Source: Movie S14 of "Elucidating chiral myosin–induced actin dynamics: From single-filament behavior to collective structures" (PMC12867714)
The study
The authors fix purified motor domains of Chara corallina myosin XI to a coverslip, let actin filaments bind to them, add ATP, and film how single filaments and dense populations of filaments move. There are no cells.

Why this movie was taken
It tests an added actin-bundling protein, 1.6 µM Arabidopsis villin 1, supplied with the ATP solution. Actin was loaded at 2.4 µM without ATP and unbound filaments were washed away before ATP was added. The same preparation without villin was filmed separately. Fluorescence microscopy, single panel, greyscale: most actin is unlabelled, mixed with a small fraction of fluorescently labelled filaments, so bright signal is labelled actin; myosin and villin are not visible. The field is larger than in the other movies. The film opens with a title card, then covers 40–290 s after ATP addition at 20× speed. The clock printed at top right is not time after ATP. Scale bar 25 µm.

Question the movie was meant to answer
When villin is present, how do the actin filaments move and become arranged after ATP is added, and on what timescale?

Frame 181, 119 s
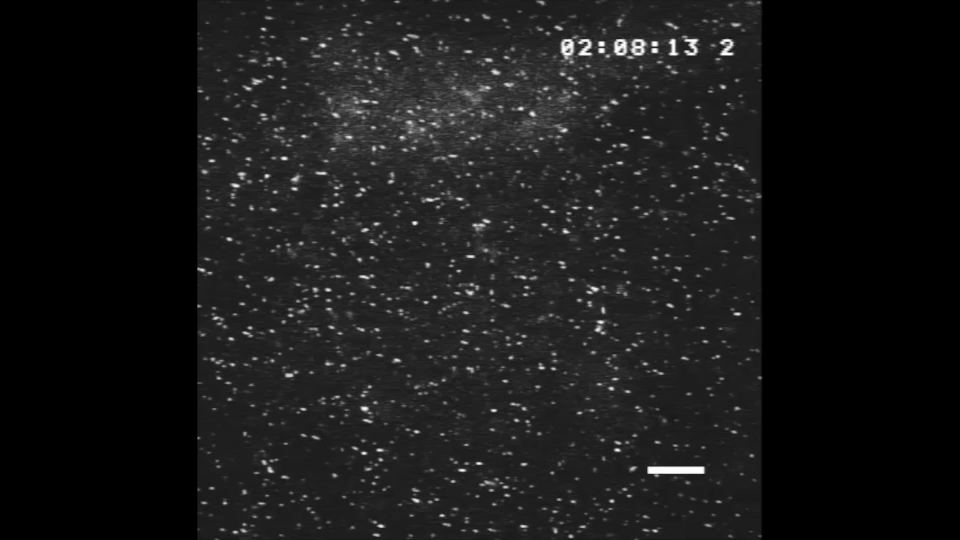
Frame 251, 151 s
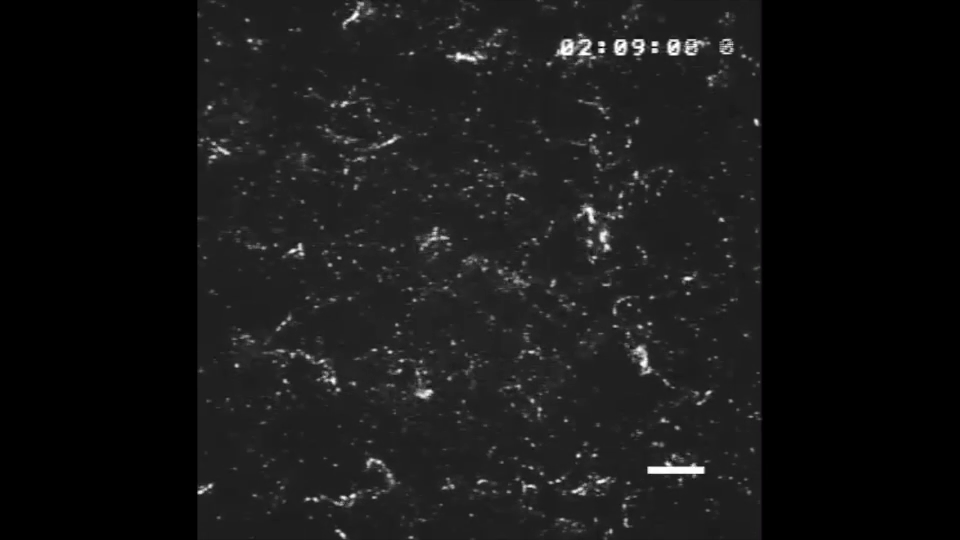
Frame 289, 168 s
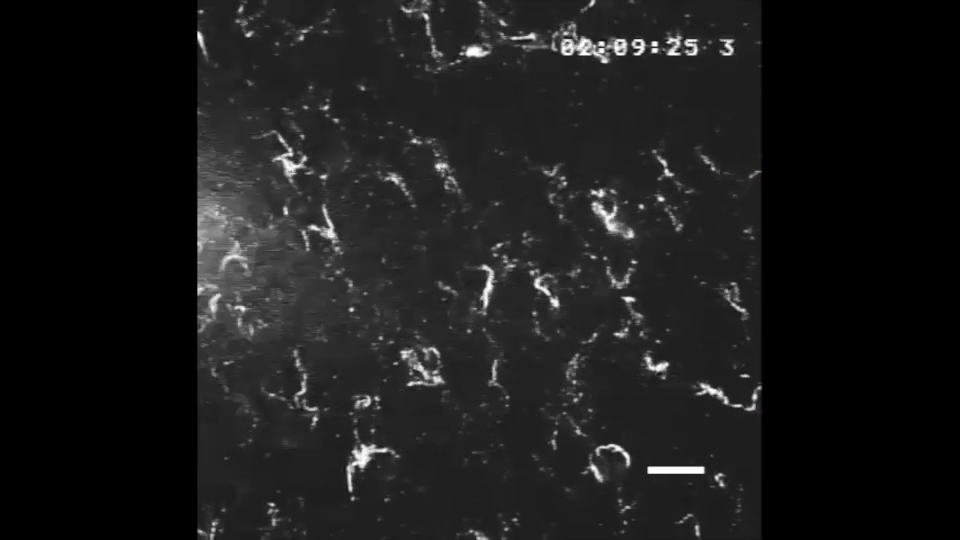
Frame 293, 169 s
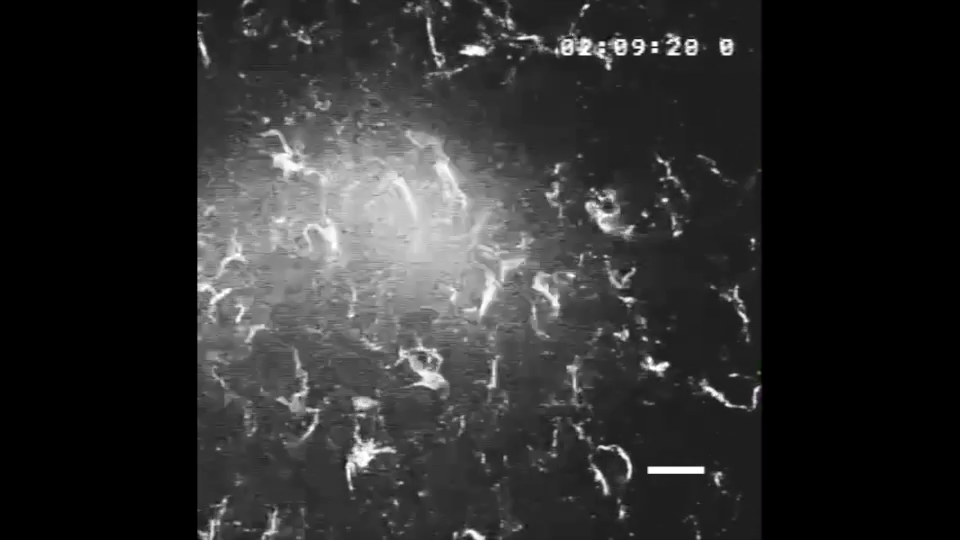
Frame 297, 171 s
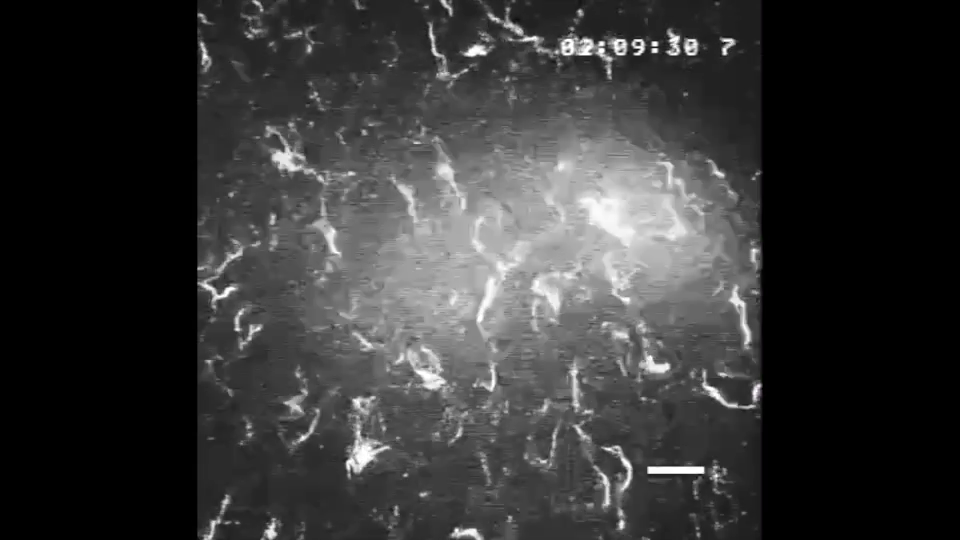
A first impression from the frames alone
The rings curve about ten times more tightly than the stream that produces them. Seen and measured in the notes: the dispersed stream turns clockwise by about 150° in 47 s while gliding at 2.5 falling to 1.7 µm/s. If each filament followed that turn, its path radius would be about 35–40 µm. The later rings circulate at about 25°/s and 1.4 µm/s at the rim, a radius of about 3 µm. Direction is the same but curvature differs by roughly tenfold. Inference: the motors' chiral bias may set handedness, while another process sets ring size, such as villin zippering a tip onto its own tail, sliding overlaps that add turns, or line tension. Slowing alone accounts for less than a factor of two if the turning rate stays fixed. This study's villin-free rings (about 17 µm across) lie in between, so some tightening may need no villin.

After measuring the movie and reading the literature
Crowded actin runs straight, then rings curl tightly
In one movie with added villin, actin filaments first stream almost straight and later form small clockwise rings; the rings are only somewhat tighter than the curves that lone filaments make on this motor, so most of the contrast comes from the stream being unusually straight.

What could not be tested comes first. No villin-free stream was tracked, no villin series exists here, and lone filaments were not measured in this chamber. Cause is therefore inferred.

The first reader saw filaments in the villin movie stream past, turning slowly clockwise, then form rings that circle far more tightly, and suggested that something beyond the motor sets ring size.

The contrast is real. The stream's mean heading swings clockwise by about 150° in roughly 40 s while speed falls from 2.6 to about 1.7 µm/s. Forty clean rings have a median radius of 2.3 µm. Of these, 37 gave a consistent rotation and 37 of 37 turn clockwise, median 28 deg/s and 1.3 µm/s at the rim.

The inferred stream radius of 35-40 µm does not hold. Individual filaments run much straighter early on: 0.15-0.4 deg/µm, a radius of about 140-380 µm. A synthetic test recovers radii from 40 to 3 µm, though tight paths give fewer windows. After about 67 s polar order falls and tracked filaments turn too slowly to explain the fast change in mean heading, so that part is probably changing membership or lost fast turners.

The useful comparison is the dilute assay. Lone filaments curve clockwise at 21 deg/µm (84 filaments); the paper gives 18, a radius of about 3 µm. 26 of 40 villin rings fall in the middle range of lone filaments, and 14 are tighter. So the stream is the outlier, and most of the contrast is its straightness.

The simplest account is that alignment suppresses the motor's clockwise bias and isolated bundles recover it. Filaments moving with and against the stream both bend clockwise at first, though this is not resolved later.

Several results limit that account. With villin and methylcellulose, all 17 clean small rings are tighter than the lone-filament median, at about 1.5 µm, after rings of about 30 µm on the same coverslip. Some rings here shrink after closing, though median shrinkage is under 20%. Two followed closures show tail winding or a lasso. A second tightening process, as the reader proposed, is likely but modest in this movie.

The paper links curvature to ring size and alignment to streaming, credits small villin rings to bundling, and does not measure stream curvature. Crowding that straightens curved active filaments is known for FtsZ, so this is a new case of a known kind. Separately, Fig. 4 labels as 10 µm a bar that the movie labels 25; speed and ring size support 25.

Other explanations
1. Villin zippering, sliding overlap or line tension sets ring size (the first reader's reading). For: tail winding in 1 event, a lasso closing on its tail in 1 event, shrinkage of a minority, S17 small rings twice as curved as dilute filaments and S17 large rings. Against: S14 ring radius is only about 1.2 times tighter than dilute filaments, so no tenfold tightening is needed. As a secondary contribution, about 70%; as the main cause of the S14 contrast, about 25%.

2. Perfusion flow carries or steers the stream. For: the paper says earliest streaming follows inflow. Against carriage: about 10% move the opposite way at 2.2 µm/s; against steering: both groups turn clockwise at frames 184-199, not resolved later; haze crosses left to right while the early stream runs left, but in later passages, not simultaneously. As origin of alignment, likely; as cause of the turn, about 15%.

3. Tracking bias toward straight paths. The synthetic control argues against it early; real limit after about 70 s. About 10% for the early result.

4. Villin or early bundling itself straightens paths, not crowding. Not excluded, since the villin-free stream was not tracked. About 20%.

5. Scale error. Fig. 4 labels as 10 µm a bar that the movie labels 25. At 10 µm the stream would run at about 1.0 µm/s against 2.95 in S1 and rings would be about 2.5 µm across against the stated 5. The Fig. 4 label is probably wrong; the stream/ring ratio is unaffected.

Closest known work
Nearest opened: PMC10709145 (Chiral and nematic phases of flexible active filaments, Nat Phys 2023; passages). FtsZ filaments follow curved clockwise single paths, form chiral rings at intermediate density and become effectively nematic at high density because crowding straightens semiflexible curved filaments; rings coexist with straighter bands. Same: alignment and density hide intrinsic curvature. Different: treadmilling FtsZ on a membrane, density varied, no bundling protein. Left as new: the size of the effect in one myosin-driven stream with villin (0.15-0.4 against about 20 deg/µm) and its following in one field until rings form.

PMC12867714 (source, opened): same data; links curvature to ring size and alignment to streaming, without stream curvature or the villin-ring to single-filament comparison.

PMC5979038, PMC7468299 and PMC8319318 (anillin ring constriction): search openings only. Fascin/skeletal-myosin rings without chirality bias are cited by the source; my search did not find the original.

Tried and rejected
Rejected: my own first reading that villin rings simply show the motor's intrinsic radius; S17 rings are nearly twice as curved.
Pooled cross-correlation after about frame 226 is dominated by static texture, so used only early. First rotation estimates with static pattern left in were biased low (11 deg/s, 0.43 µm/s); redone. First radius-over-time measure failed; redone. The automatic ring finder hit aggregates; about 20 hits and two large irregular loops were removed by eye, and near-filled rings have no measurable ridge, so counts describe clean small rings. First S17 ring search found nothing and crashed; redone: 22 detections, median 1.56 µm, 5 edge or aggregate hits dropped by me leaving 17, median 1.5. S17 rotation was consistent in 12 detections, 11 clockwise; one ring at (114, 51) gave a steady opposite sign, which aliasing at 0.5 s or true reversal could explain. Passive drift rejected by counter-moving filaments. One call naming S17 before it was opened failed. Ring radii in S2, S4, S7 were not measured.

